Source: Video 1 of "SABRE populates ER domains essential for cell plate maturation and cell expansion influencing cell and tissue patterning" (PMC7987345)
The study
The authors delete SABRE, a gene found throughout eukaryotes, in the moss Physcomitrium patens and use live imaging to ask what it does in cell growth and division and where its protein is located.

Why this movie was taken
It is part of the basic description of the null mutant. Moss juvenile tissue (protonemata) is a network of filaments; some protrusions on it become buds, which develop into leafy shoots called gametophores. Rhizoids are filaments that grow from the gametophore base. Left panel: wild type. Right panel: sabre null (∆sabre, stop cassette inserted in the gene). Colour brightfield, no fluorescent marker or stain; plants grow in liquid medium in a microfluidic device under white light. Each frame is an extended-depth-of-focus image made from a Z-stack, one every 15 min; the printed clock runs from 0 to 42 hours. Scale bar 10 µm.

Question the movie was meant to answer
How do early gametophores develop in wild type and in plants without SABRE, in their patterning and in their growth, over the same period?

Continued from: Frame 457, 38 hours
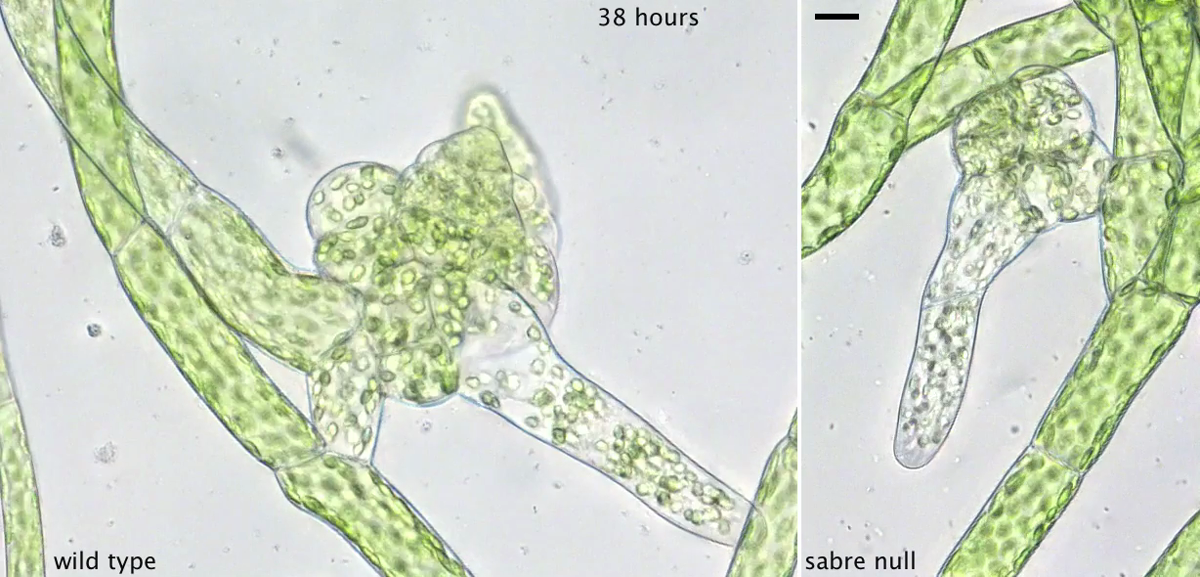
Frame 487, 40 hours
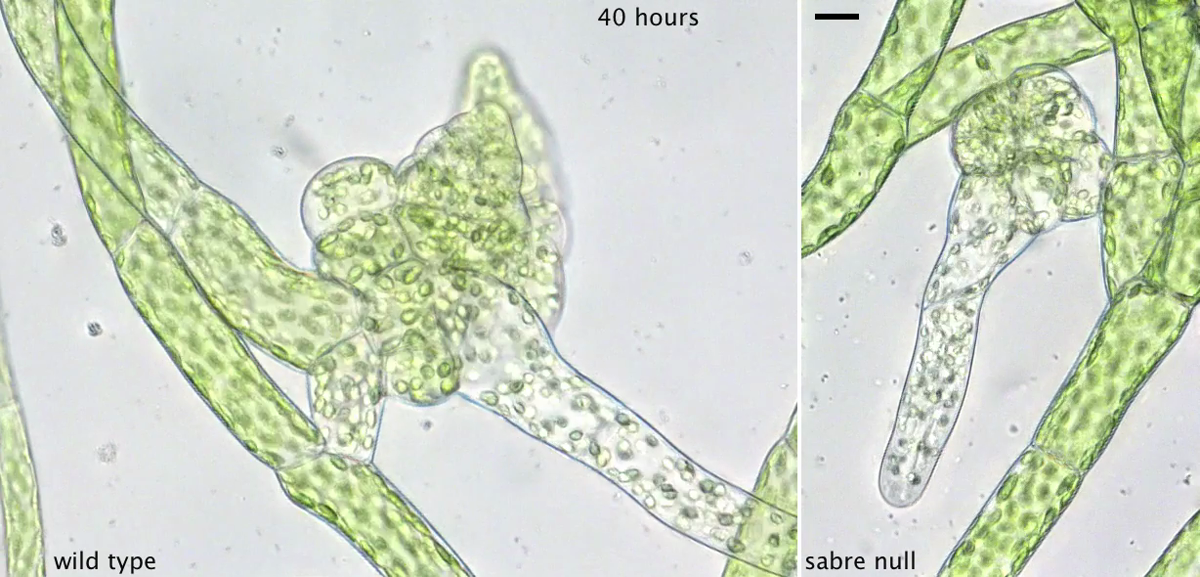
The wild-type bud is now growing in both programmes at once, rhizoid and shoot. Its second presumed rhizoid divides: a faint line crosses the clear band shortly after 38 hours, becomes a cross wall before 39, and persists as chloroplasts move back against it. The tip keeps advancing at about 13 µm per hour or more while this wall forms, then leaves view beyond the neighbouring filament, so it shows no slowing up to that point. Chloroplasts refill its pale base, as happened in the first. On the shoot side, the narrow projection rises steadily by about 9 µm and sharpens into a cone, and the chloroplast-rich summit beside it rises by about 5 µm. Both keep broad bases, and walls inside the summit become more distinct, so division with expansion seems to be building the shoot. The projection's scalloped flank suggests several cells, which makes a young leaf more likely, though their walls remain unresolved.

The null tip cell gains about 9 µm, nearly 4 µm per hour, faster than in the previous interval but still below its pace before division. Its slowdown therefore looks largely like a recoverable pause around cytokinesis. Its upper lobes shift chloroplasts but barely expand, and no shoot projection forms, so the deficit remains strongest in diffuse growth.

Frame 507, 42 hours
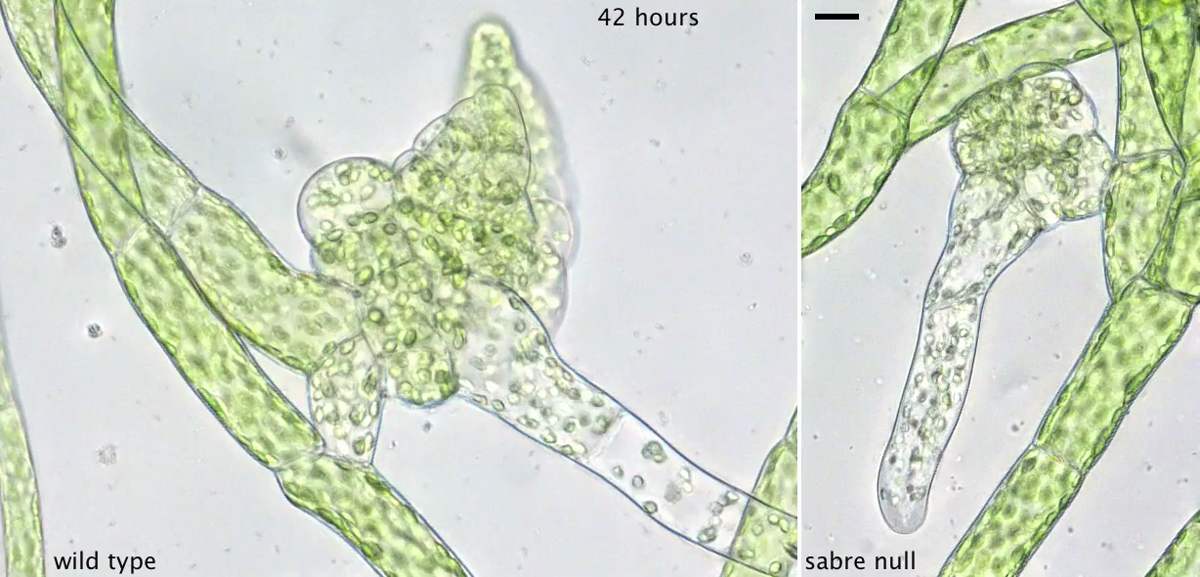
The wild-type bud now has a second divided rhizoid, and its shoot keeps rising. The cross wall in this presumed rhizoid persists and sharpens. Chloroplasts behind it stay scattered, while the rear of the distal cell clears, probably because a vacuole fills it, repeating the first rhizoid's sequence about three hours after its own wall appeared. The tapered projection rises about 7-8 µm and the broad summit about 4 µm, so the likely young leaf and the shoot beside it enlarge together, though individual cells remain hard to resolve.

The null tip cell advances about 6 µm behind its clear cap, and its cross wall persists without a comparable clear zone in front of it. The upper cells rearrange chloroplasts and bulge slightly, but no shoot projection forms. Over the whole movie the null's upper lobe has somewhat less than doubled in outline area, while the wild-type shoot region has grown roughly sixfold. By 42 hours, this null bud has polarised, divided and sustained tip growth without SABRE, yet it lacks the expansion that builds the wild-type shoot. One bud per genotype, perhaps at different starting stages, cannot show how general this is or whether weak expansion alone prevents shoot patterning.

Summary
A moss bud becomes a shoot by combining two growth modes. Some cells expand diffusely and divide to make the shoot, while others secrete new wall at one end and become filaments, probably rhizoids. Both buds were already multicellular at 0 hours. In wild type, a lateral cell polarised by 3-5 hours, grew at up to nearly 20 µm per hour, and formed a cross wall just before 12 hours as its tip left view. The upper lobes slowly swelled and partitioned. A second presumed rhizoid committed at 33-34 hours, extended at about 12-14 µm per hour and formed its cross wall between 38 and 39 hours. From about 31-32 hours a tapered projection, probably a young leaf, rose above the summit.

The null bud expanded only slowly for about 22 hours. Its outer lower cell then polarised (23-27 hours), grew as a tube at 5-6 µm per hour and divided by 34. After a near-stall at 35 hours it recovered to about 3-4 µm per hour. Its upper cells moved chloroplasts and swelled weakly but made no shoot projection by 42.

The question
The movie answers partly. Growth differs clearly in these two buds: the wild-type shoot region enlarges roughly sixfold in outline and makes a likely leaf and two presumed rhizoids, while the null upper lobe somewhat less than doubles and the bud makes one slower filament (compare 0, 21 and 42 hours). Patterning is less clear. The null bud divides, polarises a probable rhizoid initial and places a cross wall (29 and 35 hours), so early patterning is not abolished. It forms no leaf-like projection here, but another movie of this study shows older null gametophores bearing several leaves, so leaf formation is possible without SABRE and delay or weak expansion is a likelier reading than lost patterning. One bud per genotype, uncertain starting stages and poorly resolved inner walls prevent a general or mechanistic conclusion.

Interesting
1. The wild-type rhizoids' distal cells open large clear zones, probably vacuole, about three to four hours after their cross walls form (16 and 42 hours), whereas the null tip cell is still filled with chloroplasts eight hours after its own. Weak vacuole enlargement could limit null growth, or merely follow from it. Confidence is low to moderate. A tonoplast marker, with turgor measured by incipient plasmolysis, would test this.

2. The null tip cell nearly stalls just after its cross wall forms, then recovers (34-40 hours). Both wild-type tips keep advancing at about 13 µm per hour or more while their walls appear, but leave view soon after, so the matching period is missing here. In this study's protonemal movie, a null tip cell slows to below 1 µm per hour for about five hours after its wall appears, while a wild-type tip holds about 11 µm per hour. Cytokinesis may therefore interrupt tip secretion more strongly without SABRE; the pause is clear, its cause is not. Tracking many tips with microtubule, cell-plate and secretion markers in both genotypes would help.

3. One outer wild-type summit cell swells into a large, pale dome without a visible wall or tip (35-42 hours). It may have left the division programme, or be another initial before polarising. Confidence is low. Longer imaging with membrane and nuclear markers would reveal its fate.

